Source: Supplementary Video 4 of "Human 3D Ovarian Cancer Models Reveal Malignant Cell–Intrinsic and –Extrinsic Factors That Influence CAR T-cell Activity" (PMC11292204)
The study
The authors build human 3D cultures of high-grade serous ovarian cancer cells, with or without primary omental fibroblasts, add CAR T cells, and examine what affects CAR T-cell activity.

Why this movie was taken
It is the inhibitor-treated member of a pair; Video 3 is the same type of gel without inhibitor. G164 ovarian cancer cells and fibroblasts (FB) were grown in a collagen gel for 14 days with the TGFβ receptor inhibitor SB431542; CAR T cells were then added without inhibitor. The gel was cut into 350 µm slices and filmed live at 37°C on a spinning-disk confocal microscope. Green, CAR T cells (ZsGreen tag); red, EpCAM antibody; blue, fibronectin antibody. Fibroblasts have no label of their own. White lines are not explained; they are probably cell tracks from the Imaris analysis. Which CAR was used is not stated for this movie. Single panel. One image every 30 s for 30 min (61 frames); no printed clock. Scale bar 50 µm.

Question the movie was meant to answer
How do individual CAR T cells behave in a gel grown with the inhibitor: do they stay still, wobble or migrate, and how fast and how far?

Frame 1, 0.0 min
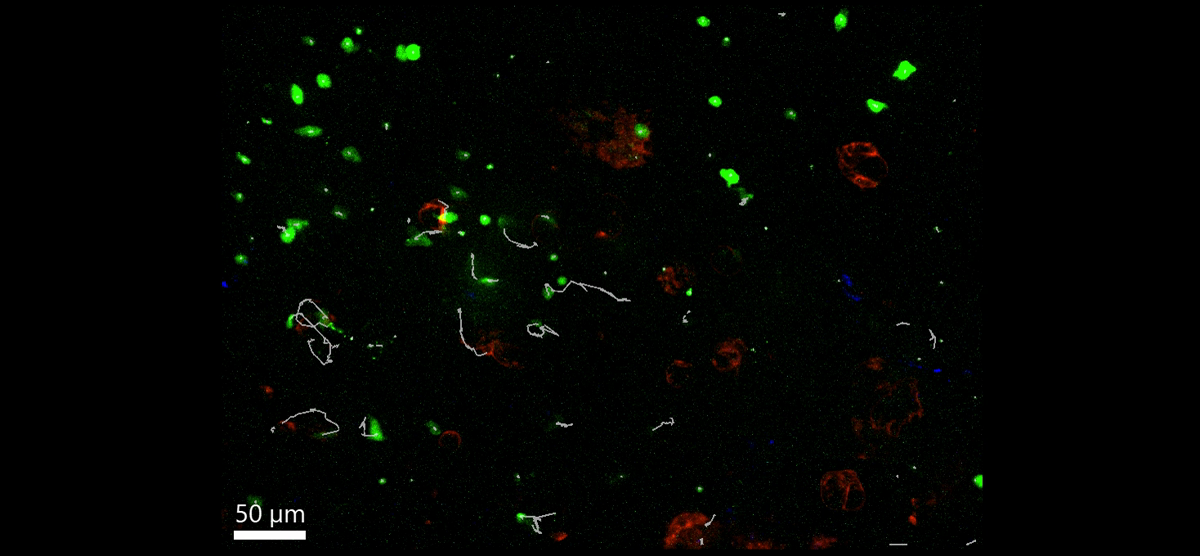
The system is a rebuilt piece of ovarian tumour, in which EpCAM-positive G164 cancer cells share a collagen gel with unlabelled fibroblasts and ZsGreen CAR T cells must crawl through the matrix to find targets. T cells generally move in such gels by actin-driven, amoeboid crawling, squeezing through pores and pausing to probe or engage cells. In other systems, TGFβ signalling activates fibroblasts to deposit and stiffen matrix, including fibronectin, and also restrains T cells directly. Because SB431542 was present during the 14 days of growth but not when T cells were added, the experiment mainly probes how a gel built under TGFβ receptor blockade affects their movement.

At the start, the cancer cells form scattered islands and rings, with EpCAM at their outlines, and fibronectin appears only as sparse patches; without the paired movie, I can't attribute that to the drug. The CAR T cells are already dispersed through the gel. Many are rounded, while others are elongated or irregular, a shape that suggests crawling. One abuts an EpCAM-positive ring, its signal overlapping the cancer cell's edge; this is contact at most, not evidence of killing. The lines, probably whole-movie tracks, range from short stubs to long or looping paths, so they predict mixed behaviour that the coming frames must confirm.

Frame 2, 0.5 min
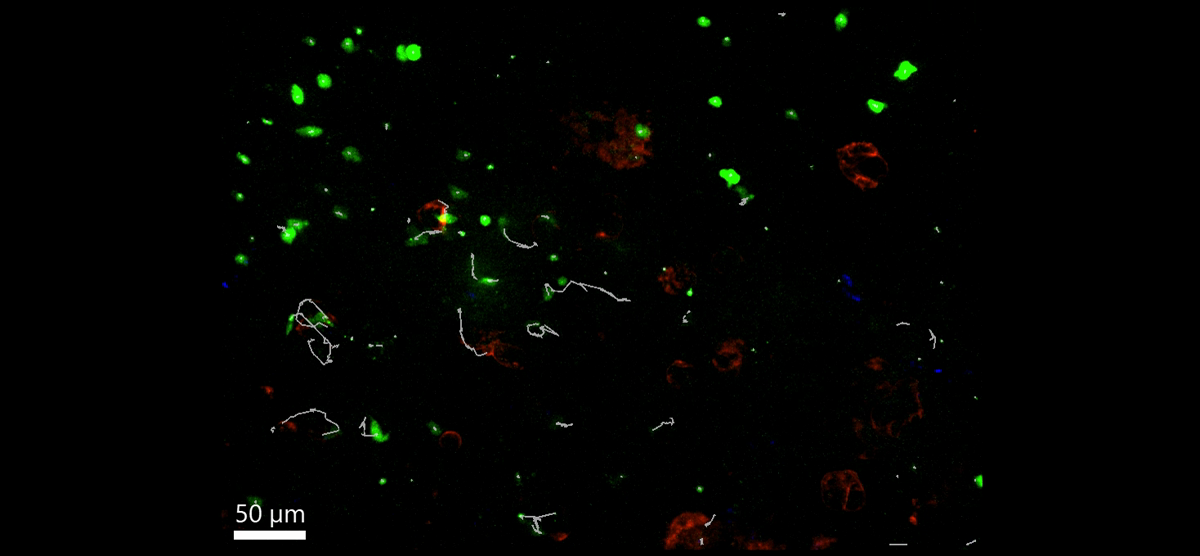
The gel holds two kinds of CAR T-cell behaviour side by side: most cells barely move in 30 s, while a few are remodelling their shape as crawling cells do. The clearest activity is around the small EpCAM-positive fragment at the looping tracks. One T cell there stretches along its flank, extending by roughly 5 µm, while its neighbour loses a thin process about 10 µm long as its body becomes more compact. That is probably a trailing tail or probing extension being pulled in by actomyosin, though it could have slipped out of the optical section. Near the lower edge, a wedge-shaped T cell shifts only about 2 µm, so I'd call it reshaping rather than migration for now.

The T cell touching the EpCAM-positive ring stays put, consistent with sustained contact, and the ring looks intact. Many rounded cells elsewhere also hold position. They could be resting, trapped or poorly viable; 30 s cannot separate these.

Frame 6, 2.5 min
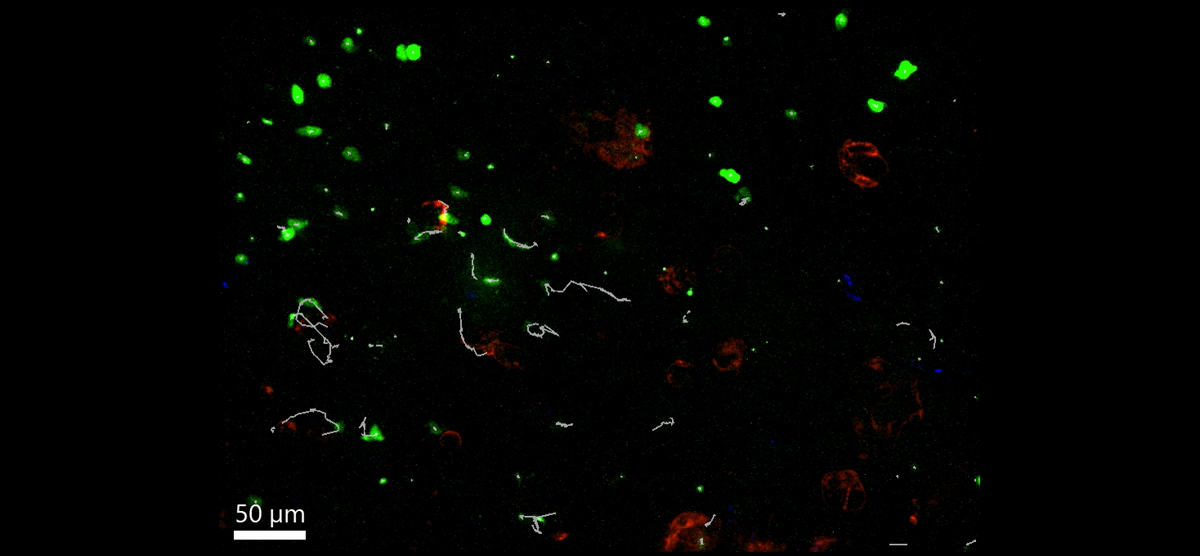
A subset of CAR T cells has now moved from reshaping to real migration. At the small EpCAM-positive fragment, one of the two T cells crawls around the cancer-cell edge, covering about 15 µm in 2 min as its body bends along the curve, while its partner stays nearly in place. This fits surface-guided crawling or scanning of a tumour target, though the matrix around the fragment could also be steering it. Near the EpCAM ring, another T cell stretches from a compact, blurred form into a slim crescent and advances roughly 12 µm, consistent with polarised, actin-driven crawling. Both follow the drawn lines, supporting their reading as tracks.

The wedge-shaped T cell spreads and shifts only a few micrometres, and most rounded cells still hold position. The T cell on the EpCAM ring remains attached. The ring's far side has dimmed, but deformation or a focus change could explain that, so it doesn't show killing.

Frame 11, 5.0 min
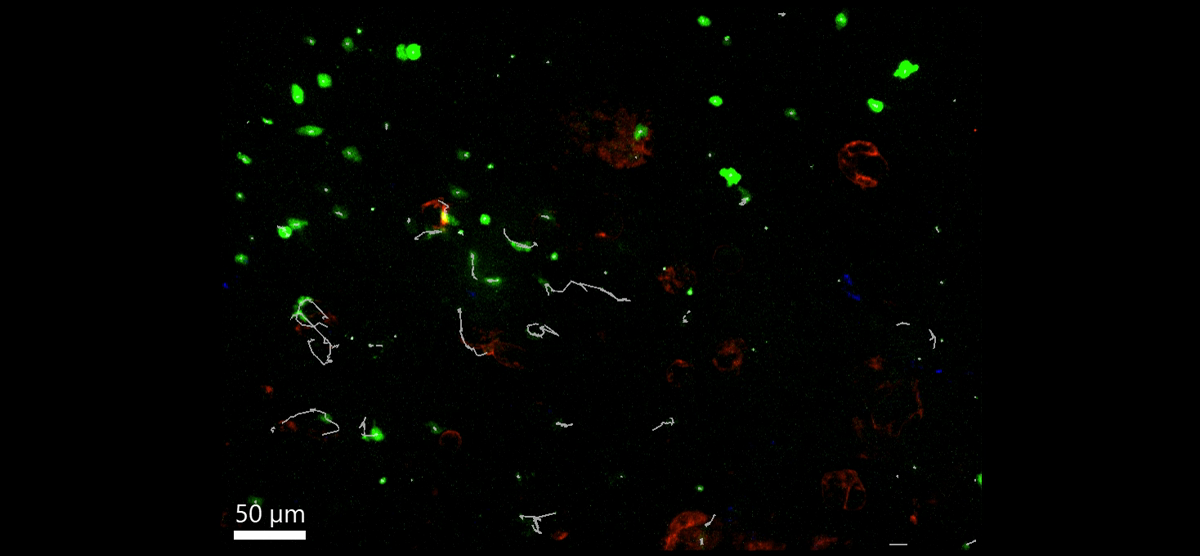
The migrating CAR T cells advance in bursts, as expected for amoeboid crawling, while a third group only wobbles. The crescent-shaped cell thrusts a thin process forward until about 4 min while its rear catches up, then withdraws that process by about 8 µm, so its body keeps a net gain of only about 6 µm. This probably reflects actin-driven protrusion, actomyosin contraction at the rear, and a leading process that found no lasting hold. A cell near the lower-left EpCAM fragments turns back along its track and covers about 10 µm, roughly 4 µm/min.

At the looping tracks, the two T cells draw together and their signals nearly merge, so contact between them may now be influencing their paths. A slender T cell also appears just below the EpCAM ring, while others fade, probably by moving through the optical section, so in-plane tracks may miss real travel.

One bright T cell far from the ring becomes lobed without moving, suggesting wobbling or early distress. The overlap on the ring lengthens along the cancer cell's edge, consistent with a broadening contact but not showing killing.

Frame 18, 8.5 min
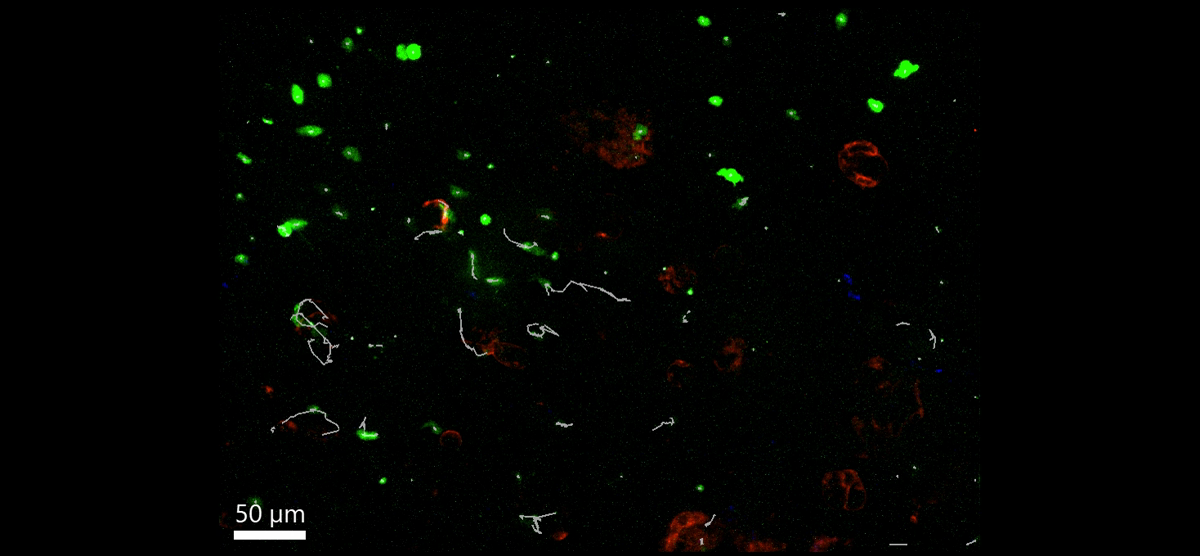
Crawling CAR T cells keep cycling between compact and stretched forms, and this again carries them forward in steps. The crescent-shaped cell rounds up by 7 min, then stretches a new front toward a neighbouring T cell, its body gaining about 7 µm; the cycle supports protrusion followed by rear contraction. The cell on the lower-left arc advances about 10 µm, near 3 µm/min. At the looping tracks, T-cell signal shifts from the top of the cancer-cell fragment down its flank, consistent with continued edge-guided crawling, though I can't separate the two cells.

The wedge-shaped cell flattens into a bar with only a few micrometres of displacement, and the lobed cell spreads sideways in place. Its continuing shape change makes active wobbling more likely, though blebbing remains possible. Most rounded cells stay still.

On the EpCAM ring, the overlap fades from about 8 min while EpCAM persists. The T cell may be sliding or loosening its contact, but nearby EpCAM outlines also change, so a focus shift could contribute. No killing is evident.

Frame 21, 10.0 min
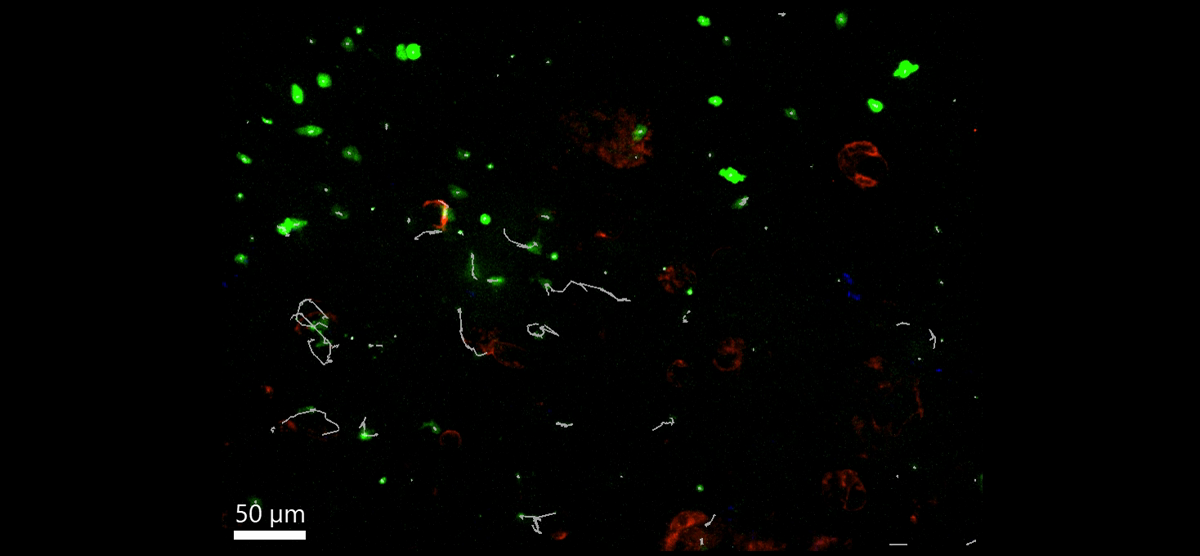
The CAR T cells at the small EpCAM-positive fragment make the fastest move of this interval. One spreads broadly along the flank at 9 min, then leaves the edge and crosses the cancer-cell signal, covering about 15 µm in 1.5 min. A second T-cell signal pulls away below it, so the near-merged pair has separated, arguing against a stable T cell-T cell attachment. The crossing cell may be scanning the tumour surface or passing above or below it; one optical plane cannot show invasion.

Elsewhere, movement slows. The crescent-shaped cell becomes triangular and sends out a side process with little net gain, perhaps choosing a new front, and the lower-left arc cell advances only about 4 µm. The bar-shaped cell contracts into a compact body without travelling, again wobbling rather than migrating.

On the EpCAM ring, the T-cell overlap does not recover: its signal along the cancer cell's edge stays about a third below its level in the first 7 min and is still declining, while a dim T-cell body remains just outside. The T cell is therefore still there, with a looser contact or partly out of the plane. Most rounded cells remain still.

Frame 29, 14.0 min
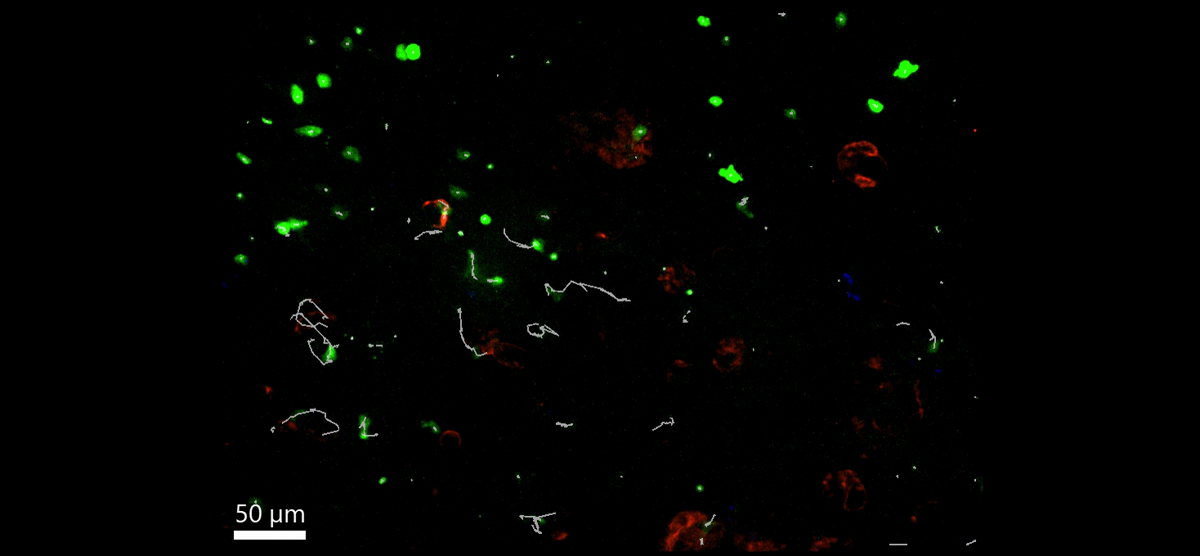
The CAR T cell that crossed the small EpCAM-positive fragment does not settle there: it leaves the cancer cell and travels about 15-20 µm into the lower loop of the tracks, mostly by 12 min. It then spreads, pauses and compacts by 14 min. Its visit looks more like brief scanning than stable engagement, although the T-cell signals converge again and I can't assign each to its original cell.

The wedge-shaped cell, until now a wobbler, stretches to roughly 15 µm along its track, with a bright mass shifting forward by 14 min. This suggests that reshaping can precede migration, so "wobbling" may be a phase rather than a fixed class. Conversely, the triangular, formerly crescent-shaped cell retracts into a compact body with little net travel, probably pausing between protrusion cycles.

New T-cell signal near the right-hand curved track and the large lower EpCAM island probably marks entry into the optical section. Most rounded cells stay still. T-cell overlap on the EpCAM ring thins further by 12-13 min but is still present at 14 min, so the contact appears to be weakening gradually rather than ending.

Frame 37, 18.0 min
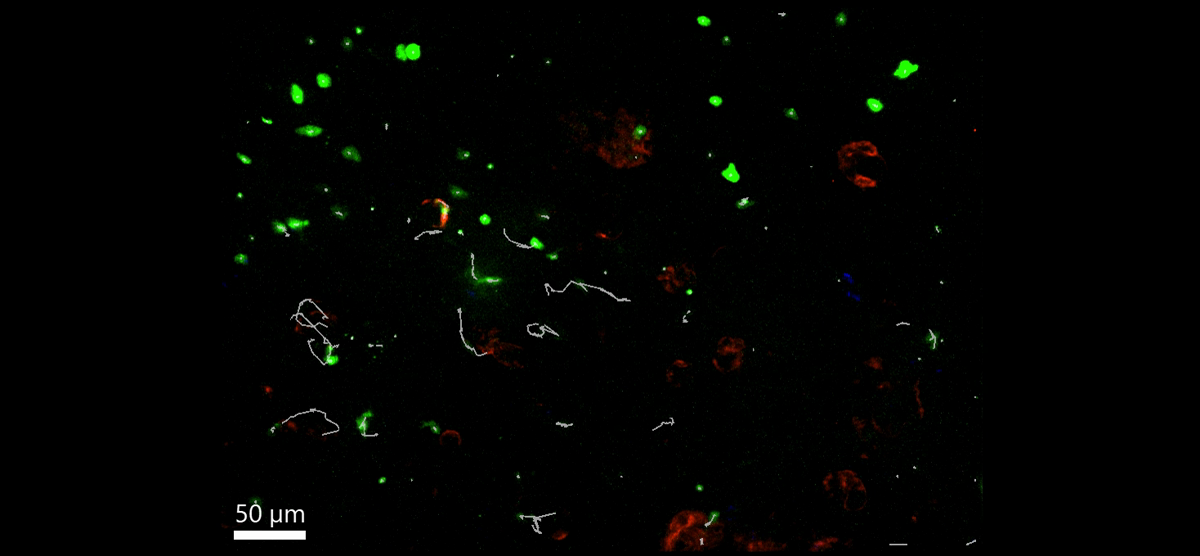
CAR T cells exploring the gel swap roles: some quiet cells start to travel while earlier movers pause, so motility looks intermittent rather than fixed by cell. The lower-left arc cell advances about 15 µm past EpCAM fragments, and a faint, slender cell moves a similar distance along the central zigzag track, both near 4 µm/min. Another shifts roughly 10 µm along the edge of the large lower EpCAM island, and a very faint T cell creeps about 6 µm along the margin of the central EpCAM cluster, as if following the cancer cells' border.

Below the EpCAM ring, an upright T cell fades, probably by leaving the optical section, while its separate, bar-shaped neighbour lengthens toward it without travelling. In the lower loop, the T cell that crossed the fragment only reshapes.

The wedge-shaped cell keeps its forward shift: its mass moves about 4 µm further along its track and its rear draws in, so its reshaping has become slow crawling. The T-cell signal on the EpCAM ring partly recovers from about 15 min, staying well below its starting level, which supports lingering contact rather than detachment. A lobed bright cell smooths its outline in place, which fits wobbling better than progressive blebbing. Most rounded cells stay still.

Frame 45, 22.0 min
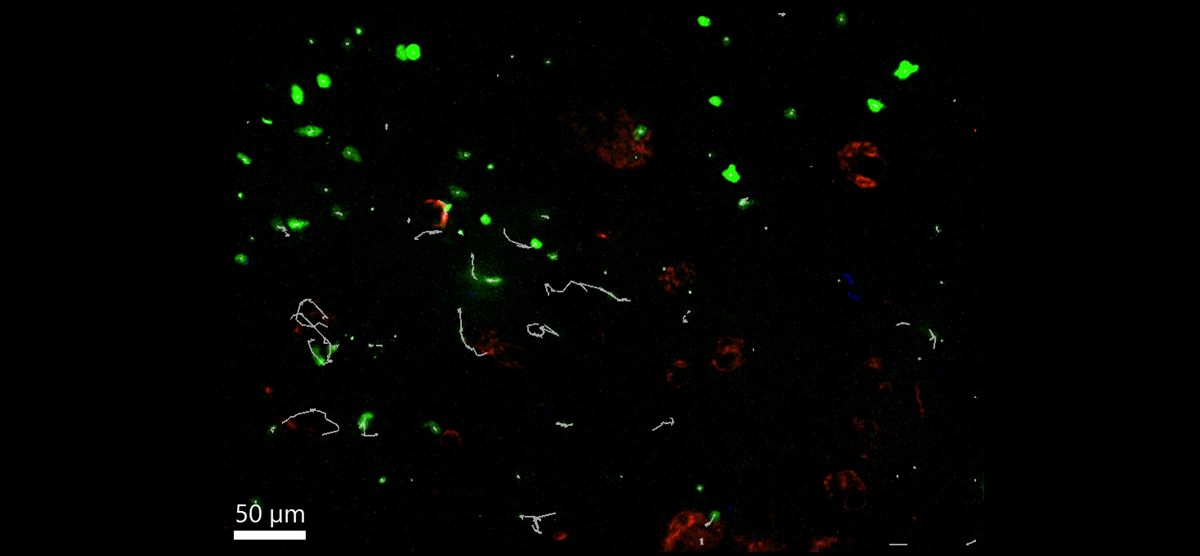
The CAR T cell in the lower loop resumes travel after its pause, and it seems to choose a direction before moving its body. It pushes a process down and away from the cancer-cell fragment by 18.5-19.5 min, gathers behind it at 20.5 min, then spreads and turns up the loop's far side by 22 min, a net gain of roughly 10 µm. This fits a protrusion that probes the gel and then pulls the rear along. The faint, slender cell on the central zigzag track appears to go further, about 20 µm, suggesting an easier path through the matrix.

The wedge-shaped cell sends out several processes at 19.5-20 min, then folds into a comma shape in place: active protrusion without one lasting front. The formerly crescent-shaped cell rounds up, and the lower-left arc cell has stopped.

At the EpCAM ring, T-cell signal gathers at the outer edge by 22 min. Contact may be shrinking or shifting, but the ring persists, with no evident killing. Most rounded cells remain still.

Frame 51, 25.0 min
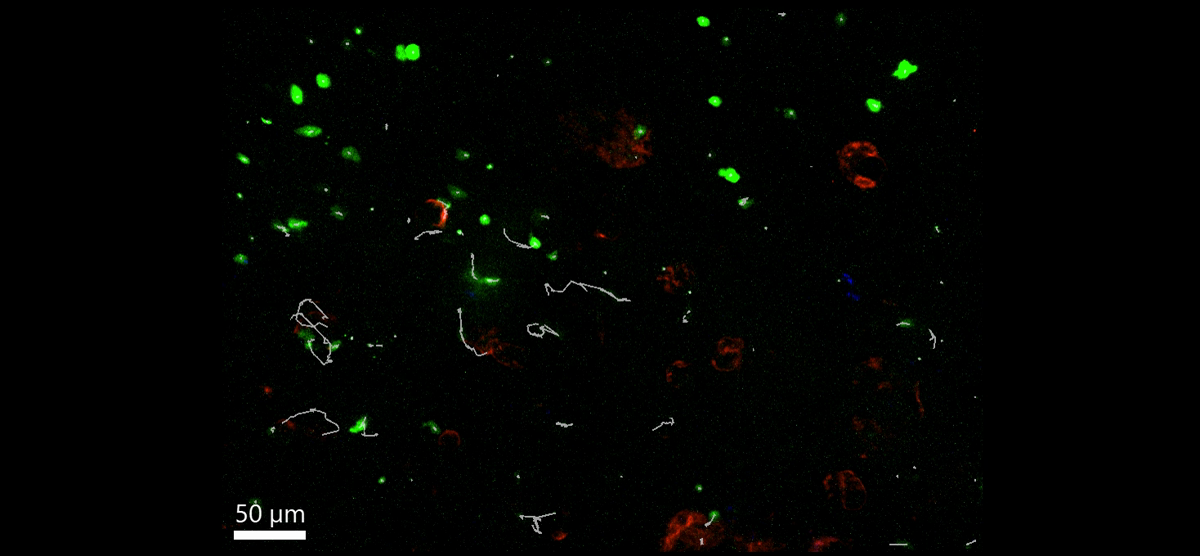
The CAR T cell in the lower loop tests one direction, gives it up and travels another way, which fits exploratory crawling. It pushes a process sideways, away from the loop, at 23-23.5 min, draws it in by 24 min, then moves back toward the EpCAM-positive fragment by 25 min, a net gain of about 15 µm, mostly in the last minute. Probably the first protrusion failed to find a passable gap or a grip on the matrix. A second T cell stays behind on the loop's near side, where the two had paused together, so a shared path did not hold them together.

Near the right-hand curved track, one T cell makes the quickest dash so far: between 22 and 23.5 min it stretches into a faint, drawn-out body, then gathers at its new site about 19 µm away, near 13 µm/min, and holds still. Its signal spans the gap at 23 min, which favours one moving cell over two crossing the optical section. The wedge-shaped cell straightens and leans over, its body shifting about 6 µm. On the EpCAM ring, T-cell signal shrinks and dims from 24 min, but it has partly recovered before, so detachment is unproven. Most rounded cells remain still.

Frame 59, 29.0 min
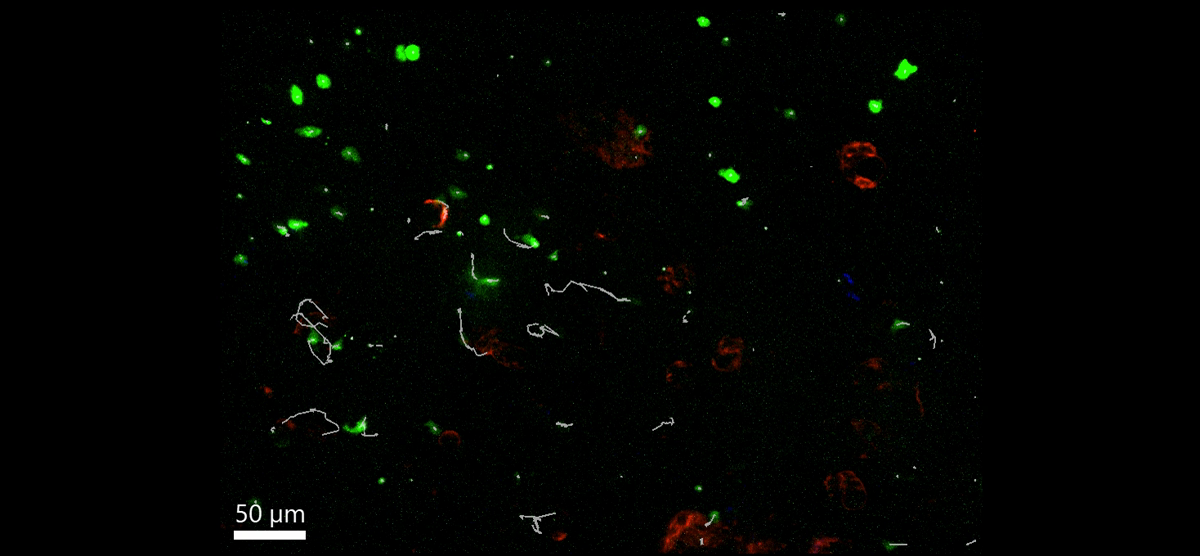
Most of the bright, active CAR T cells are now reshaping in place, but migration has not stopped in the gel. The faint cell on the central zigzag track goes on about 16 µm, past the end of its drawn line, near 4 µm/min before slowing at 28-29 min. Pausing is therefore a matter of individual cells rather than a phase shared by all. The T cell in the lower loop, which had just rushed back toward the EpCAM-positive fragment, draws its stretched body into a compact form beside it and stays there; this could be a pause to probe the cancer cell or simply rear contraction. The formerly crescent-shaped cell goes from round to elongated, leaning back along its old path by only about 3 µm. The wedge-shaped cell spreads, compacts and spreads again, still without one lasting front. The T cell near the right-hand curved track tilts at 27 min and swings back by 28.5 min, as if tethered.

One T cell at the lower right margin shifts several micrometres. On the EpCAM ring, T-cell overlap stays weak from about 26.5 min, making loosened contact more likely, though a focal change remains possible; the EpCAM outline persists, with no evident killing. Most rounded cells remain still.

